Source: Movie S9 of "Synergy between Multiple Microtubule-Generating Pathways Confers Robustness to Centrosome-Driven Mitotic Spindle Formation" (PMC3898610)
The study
The authors film mitosis in living Drosophila syncytial embryos, where many nuclei divide together in a common cytoplasm. They use mutations, injected interfering antibodies and cold treatment to disturb different sources of microtubules and test how the mitotic spindle forms.

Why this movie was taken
It tests embryos in which the pericentriolar material of centrosomes is disturbed. All embryos express EB1-GFP (grey), which marks growing microtubule plus ends. Three panels: A (left), cnn mfs7/cnn hk21 mutant, lacking normal Centrosomin, which connects centriole and pericentriolar material; B (centre), control embryo injected with a high concentration of antibody against DSpd-2, a pericentriolar protein; C (right), cnn mfs7/cnn hk21 mutant injected with antibody against Dgt6, a subunit of Augmin, a complex needed to make new microtubules from existing ones. Spinning disk confocal, five slices per stack, 22 °C. The movie covers interphase and nuclear envelope breakdown onwards. Printed clock runs 00:00 to 02:42 (apparently min:s). Each field is 37.84 µm wide; no scale bar.

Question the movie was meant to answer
Where does EB1-GFP signal appear over time in each condition, and do spindles form?

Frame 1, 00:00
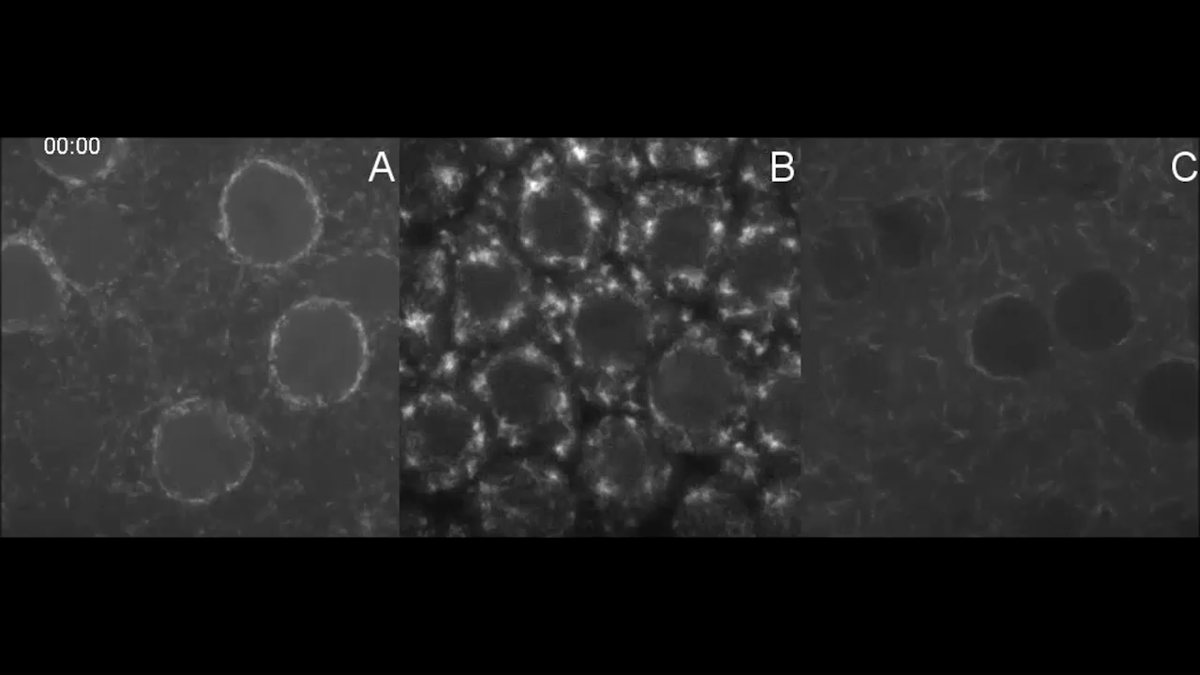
In the syncytial fly embryo, nuclei divide in near synchrony within one shared cytoplasm. Normally each nucleus carries paired centrosomes, whose pericentriolar material nucleates most of the microtubules. After nuclear envelope breakdown (NEBD), these microtubules invade the nuclear region and capture chromosomes, while chromatin-driven nucleation and Augmin-dependent branching from existing microtubules add more. EB1-GFP rides growing plus ends, so it reports where microtubules are polymerising, not their whole length. The experiment asks what can still build a spindle when pericentriolar material is disrupted, and whether Augmin is then needed.

All three embryos still appear to be before NEBD, with smooth, round nuclei and no spindles. In the cnn mutant, no nucleus shows a clear pair of asters; growing ends instead line the nuclear rim, with sparse short comets in the cytoplasm. The nuclear interior is slightly brighter than the cytoplasm, perhaps because soluble EB1-GFP is already entering. After anti-DSpd-2, growth continues from many small, star-like foci around and between nuclei, probably scattered fragments of pericentriolar material or other ectopic organising centres. In the cnn mutant with anti-Dgt6, nuclei exclude EB1-GFP and have only faint rims, amid scattered comets. That fits reduced amplification without Augmin, though slightly earlier cycle timing could contribute.

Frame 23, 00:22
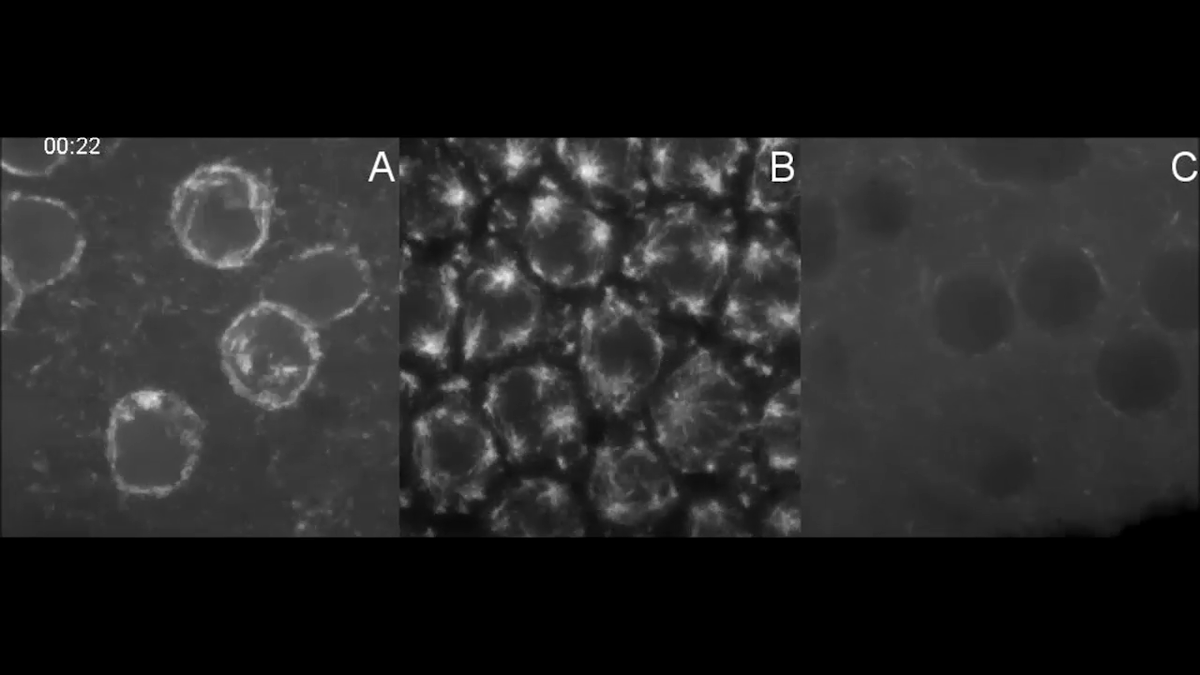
Nuclear barriers are opening in the cnn and anti-DSpd-2 embryos, and the embryos diverge in where microtubules then grow. In the cnn mutant, growing ends first concentrate into a thick rim around each nucleus while long cytoplasmic comets thin out. From about 00:14 patches appear just inside the rim, and by 00:22 two nuclei hold short bundles, without an obvious pair of asters. Growth within the nuclear region therefore does not need normal centrosomes; probably chromatin-driven nucleation, or rim microtubules turning inward, supplies it.

After anti-DSpd-2, scattered foci gather into fewer, stronger asters against the nuclei, probably by motor-driven clustering plus increased nucleation. Fibres enter some nuclear regions, one as early as about 00:08, so nuclei are not perfectly synchronous.

With anti-Dgt6 in the cnn mutant, most nuclei stay about a fifth darker than the cytoplasm, so their envelopes still exclude EB1-GFP. Cytoplasmic comets nevertheless fall to less than half of their starting density, and no internal bundles form. Reduced Augmin amplification fits the loss of comets, although focus may add to it, and the missing bundles are not yet informative because this embryo lags.

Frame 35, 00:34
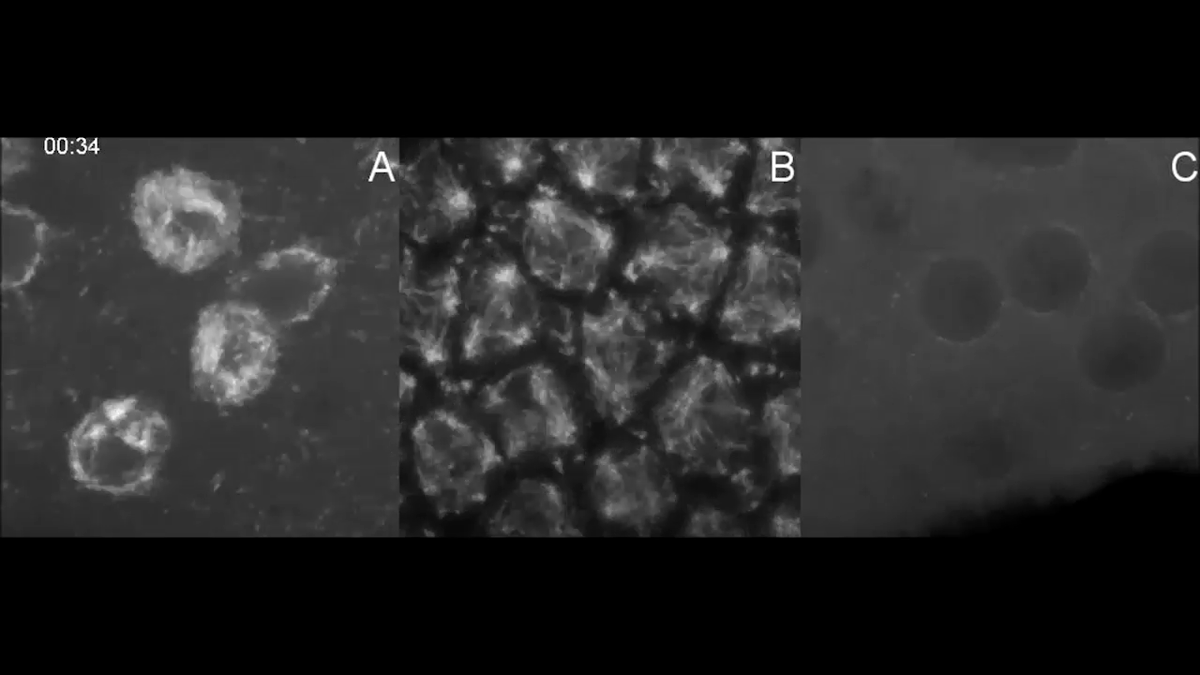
In the cnn mutant, microtubule growth is now building up inside the nuclear regions. The two most advanced nuclei go from a rim with a few bundles to a dense EB1-GFP mesh that absorbs the rim and leaves a darker core, possibly condensed chromosomes. New signal spreads mainly from existing bundles and the rim, as expected if microtubules template more microtubules, though chromatin-driven nucleation could add to it. A third nucleus follows about 10 s later, its patches enlarging from one side, while two others still have only rims, so the nuclei are clearly asynchronous. None has two focused poles yet.

After anti-DSpd-2, fibres spread from the asters across most nuclear regions and the foci stand out less, so growth is moving from the poles into forming spindles, some of them multipolar.

In the cnn mutant with anti-Dgt6, nuclei remain darker than cytoplasm, with faint rims and no internal growth. This persistent exclusion means NEBD is not established there, so a delay still cannot be separated from failed assembly.

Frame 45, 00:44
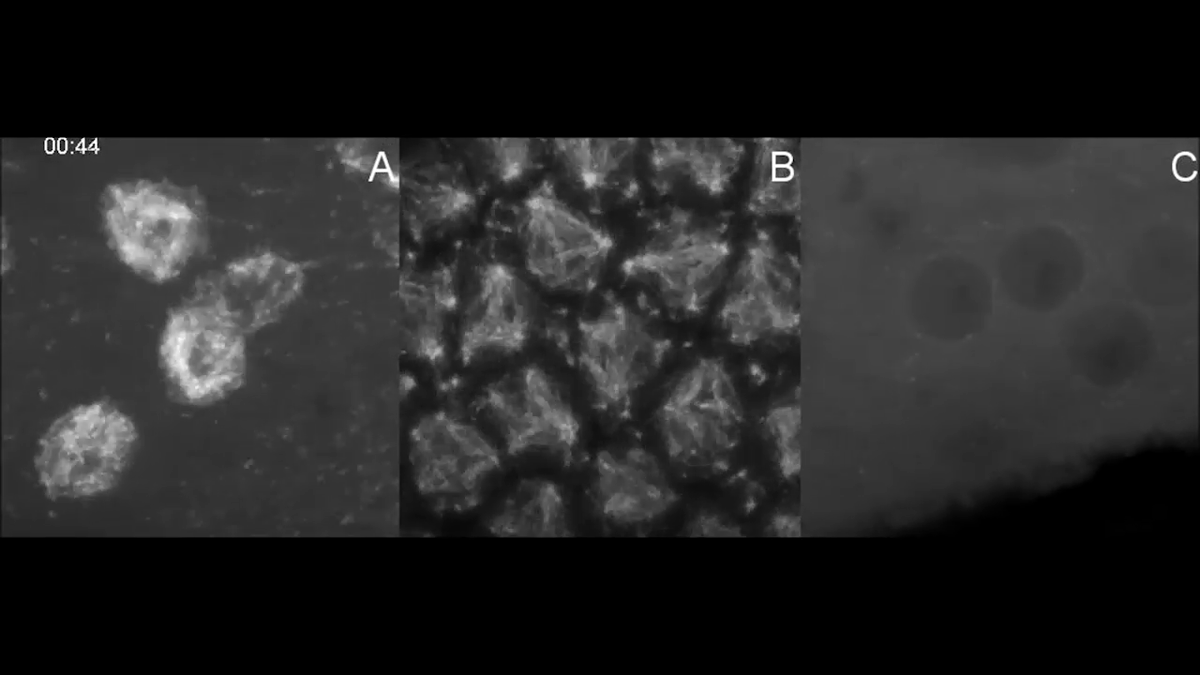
In the cnn mutant, the inward growth sequence now repeats in the later nuclei. The third nucleus converts its patches and remaining rim into a mesh across most of its interior, while the oval nucleus begins at about 00:38, its smooth rim breaking into short bundles that turn inward. Growth thus starts near the rim and spreads inward, with little sign that cytoplasmic asters feed it. In the two most advanced nuclei, bundles close around a smaller dark core, probably gathering chromosomes, yet still without a clear bipolar axis. Fine growing ends also bridge the two touching nuclei, so their arrays may be merging or simply overlapping.

After anti-DSpd-2, fibres straighten and converge on two or more corners per array, giving angular, often multipolar spindles. The remaining foci are thus acting as poles.

With anti-Dgt6 in the cnn mutant, EB1-GFP entry appears to have begun nucleus by nucleus. One nucleus at the edge of the field almost matches the cytoplasm, while three central ones stay about 13-20% darker and now show darker patches inside, probably condensing chromatin. No internal bundles form, but most of these nuclei are still too early to count as failed assembly.

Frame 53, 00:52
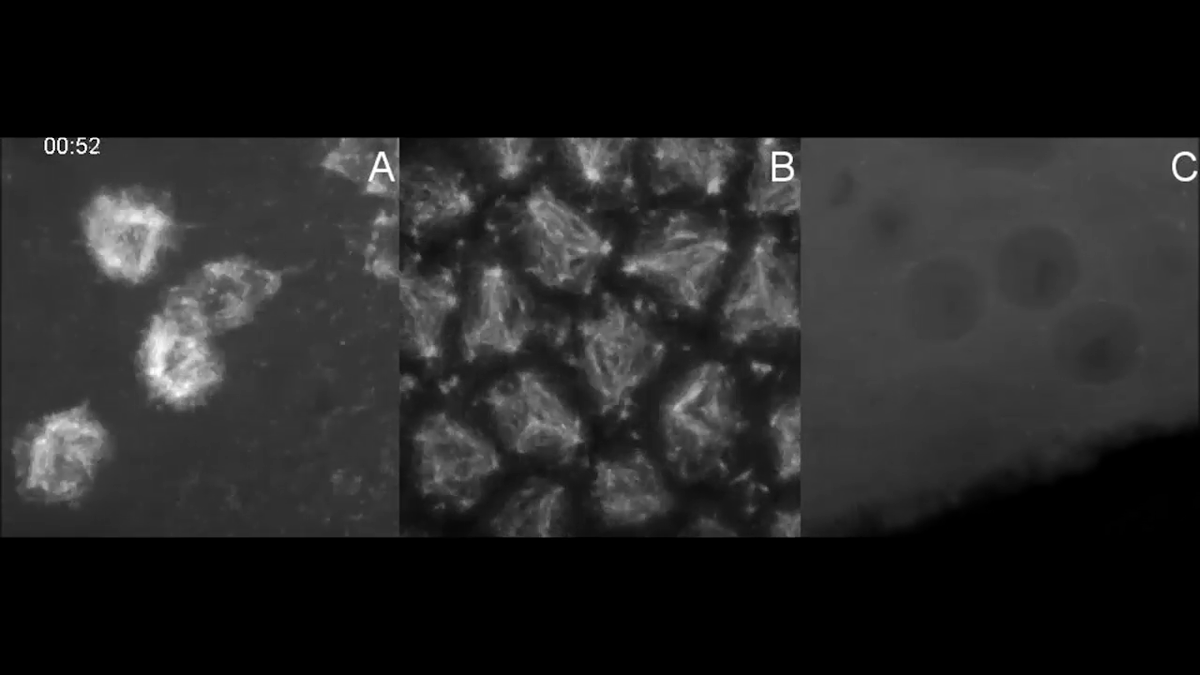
In the cnn mutant, the disordered meshes are starting to organise into thicker bundles. In the uppermost array, straight bundles now frame a smaller, partly filled core. Its touching neighbour keeps a heavy band along one side as finer fibres cross its centre, and the third nucleus coarsens from a fine mesh into distinct bundles with a short point at its edge. Crosslinkers and motors are probably sorting microtubules that formed without normal asters. Order is thus emerging from within, but no array yet has two clear poles. The oval nucleus still lags, with a patchy interior.

After anti-DSpd-2, the angular, often multipolar spindles largely hold their shape. Growth is now spread along their fibres more than concentrated at the corner foci, suggesting that the poles established earlier are persisting.

With anti-Dgt6 in the cnn mutant, EB1-GFP entry is extending to a second nucleus, which is now only about a tenth darker than the cytoplasm, while dark patches, probably condensed chromatin, stand out more in its neighbours. The barriers are thus becoming leaky at different times, although focal drift could contribute. No internal bundles appear.

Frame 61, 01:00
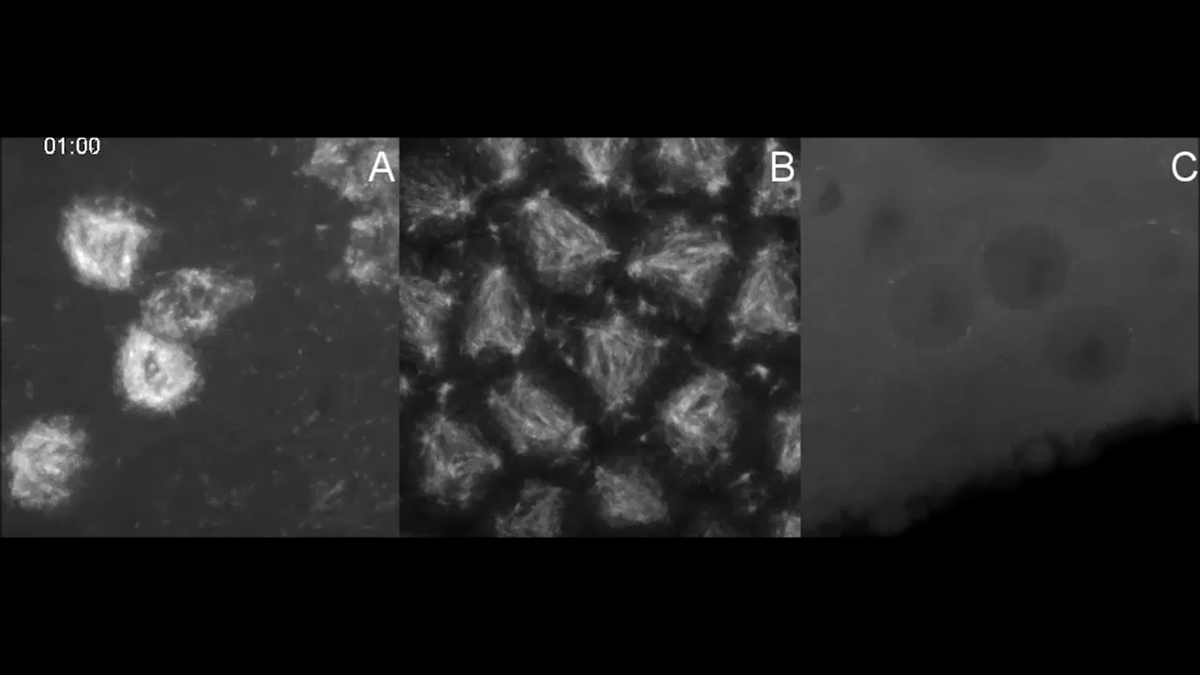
In the cnn mutant, the arrays are becoming denser and more compact, but microtubule growth is still not resolving into two poles. The lower touching array rounds up as its heavy side band spreads into a thick ring around a small dark core, probably chromosomes. In the uppermost array, fibres fill much of the core while straight edge bundles keep it angular, and the third array becomes a denser mesh and loses its short point. That point was therefore not a stable pole. The oval nucleus remains patchy, and its boundary with its neighbour is now clearer, favouring adjacent arrays over a merger.

After anti-DSpd-2, fibres fill in between persisting corners. Some arrays look more elongated, but several remain triangular, so extra poles have not been eliminated.

With anti-Dgt6 in the cnn mutant, nuclear edges soften and one nucleus nearly matches the cytoplasm, consistent with progressive EB1-GFP entry. A few comets appear near its rim, so plus-end growth is still possible, but no internal bundles form.

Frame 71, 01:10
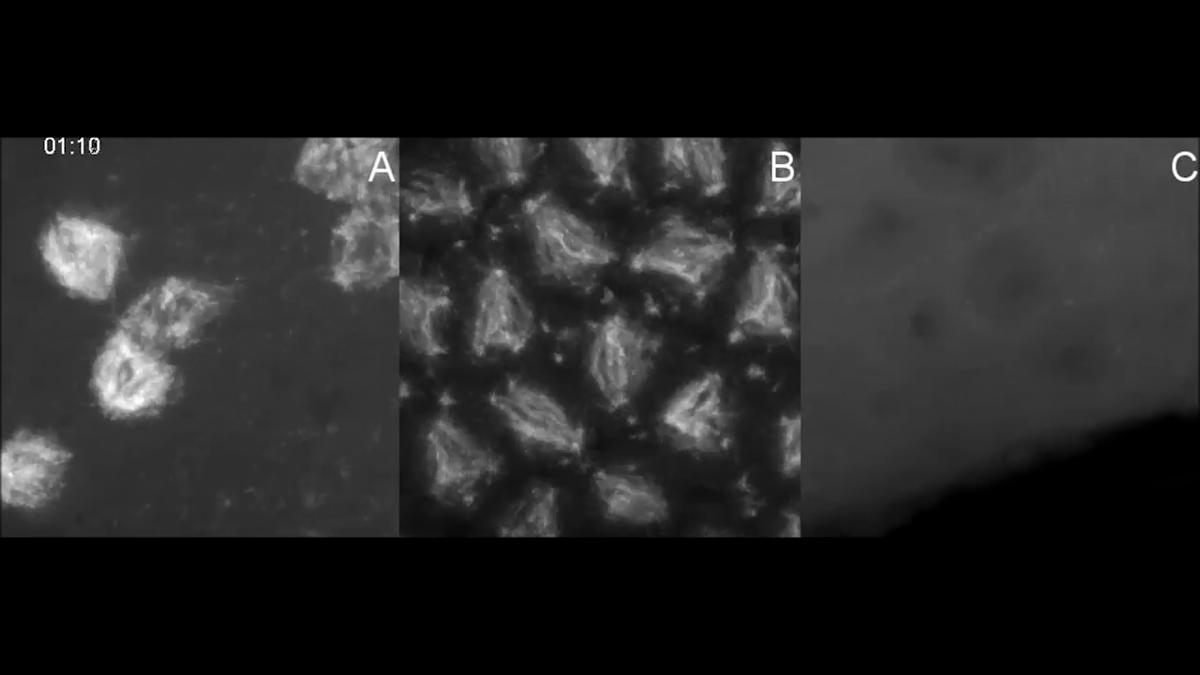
With anti-Dgt6 in the cnn mutant, the nuclear barrier is failing nucleus by nucleus, yet no spindle microtubules follow. One nucleus loses its outline at about 01:04, leaving a small dark patch, probably condensed chromatin, in EB1-GFP close to cytoplasmic brightness. A neighbour loses most of its outline by about 01:10, whereas another keeps a faint, darker oval around its patch. Comets have become very rare. Focal drift may add to the blurring, but the absence of internal bundles now begins to suggest failed assembly rather than simple delay.

In the cnn mutant, the advanced arrays are aligning their fibres. The uppermost fills in its core with roughly parallel bundles, and the lower touching array's core stretches into a slit flanked by straight bundles, probably as motors and crosslinkers sort microtubules around chromosomes. Neither has two clear poles. The oval array coarsens but stays patchy.

After anti-DSpd-2, several arrays narrow as fibres gather into thicker bundles. Some now look nearly bipolar, while others remain triangular, and small foci persist outside them without building spindles.

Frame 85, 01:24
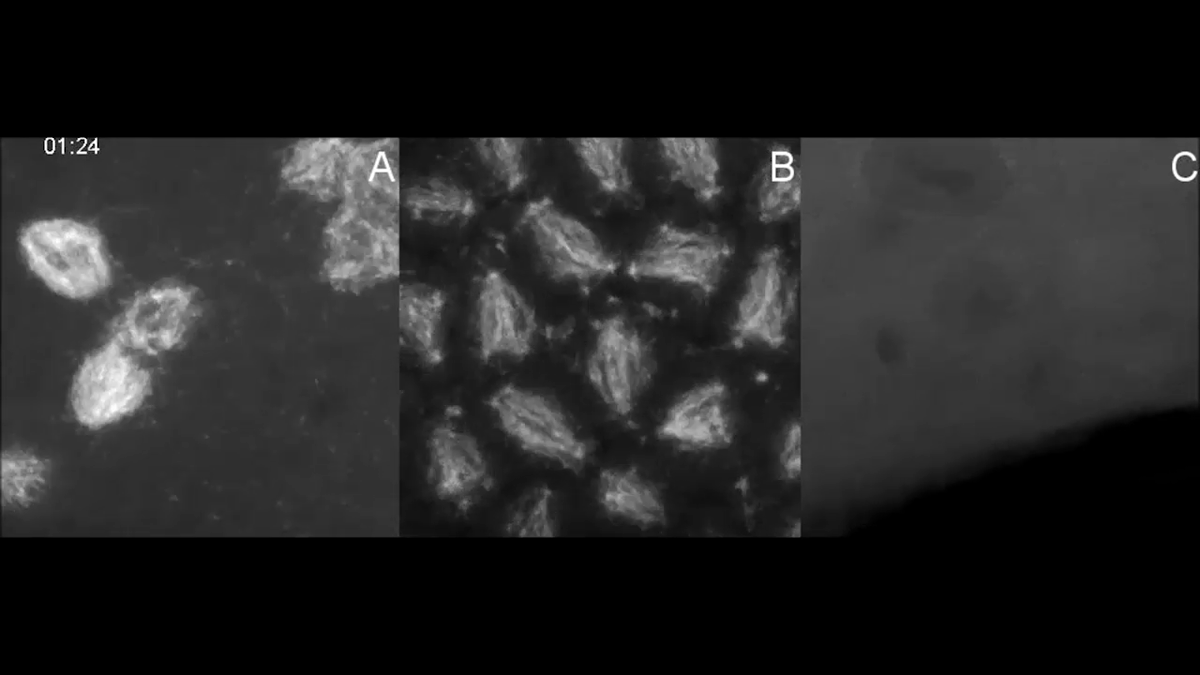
In the cnn mutant, microtubules keep packing into compact oval arrays, but not into clearly bipolar spindles. The lower touching array narrows and lengthens, and by 01:22 growing ends fill its slit-like core, giving a dense body with blunt ends. The uppermost array also becomes oval, but its dark core reappears at about the same time. Such opposite, abrupt changes may partly reflect a shift in focal plane, so core filling alone is weak evidence of progress. The oval array draws in its extended tip and separates more clearly from its neighbour, probably as crosslinkers and motors compact its still coarse mesh.

After anti-DSpd-2, most arrays keep slimming by up to about 1 µm while their fibres stay gathered at established corners. Broad or split ends persist, so the bundling of fibres is running ahead of the joining of extra corners.

With anti-Dgt6 in the cnn mutant, dark chromatin-like patches persist without internal bundles, and comets are almost absent. Two patches now lie in EB1-GFP nearly as bright as the cytoplasm, while two others keep a faintly darker oval around them. Lost or weakened exclusion is therefore not followed by microtubule growth, which makes failed assembly more likely than delay.

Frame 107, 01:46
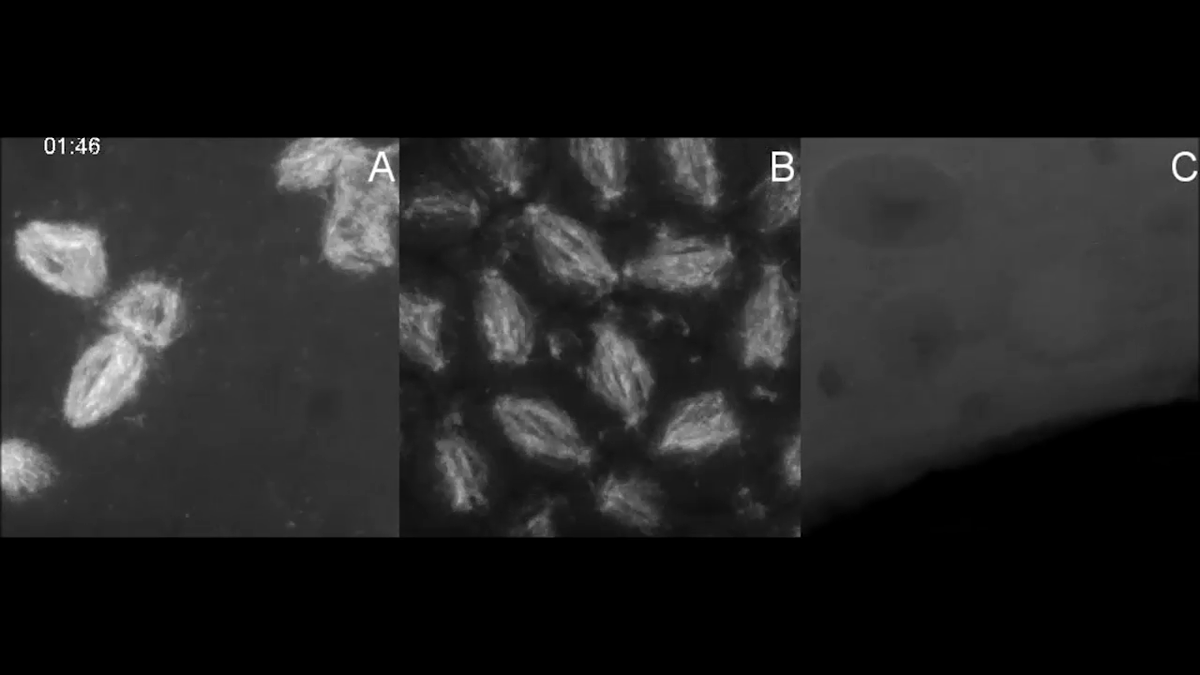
Spindle fibres are now aligning into tapered arrays even with disrupted pericentriolar material. In the cnn mutant, the lower touching array lengthens, narrows and tapers at its free end as nearly parallel bundles separate around a long slit. Motors and crosslinkers are probably sorting microtubules and drawing their ends together, without visible asters. The slit runs along the fibres, so it may be a gap between bundles; my earlier reading of it as chromosomes is uncertain. Its neighbour remains a ring around a dark core, so organisation is uneven.

After anti-DSpd-2, several triangular or square-ended arrays become slimmer and lens-shaped. Extra corners are probably being gathered into two poles.

With anti-Dgt6 in the cnn mutant, no spindle forms. The patch bared at about 01:04 stays without bundles for some 40 s, about twice the time that advanced cnn nuclei took to go from their first internal patches to a mesh. Two nuclei keep a darker oval, one of them sharper than before, which may be focal. In fly spermatocytes layers of membrane outline the former nuclear volume throughout division (PMC4042853), so an oval alone does not prove an intact barrier. Another nucleus-sized area stays about a tenth brighter than cytoplasm, also without fibres.

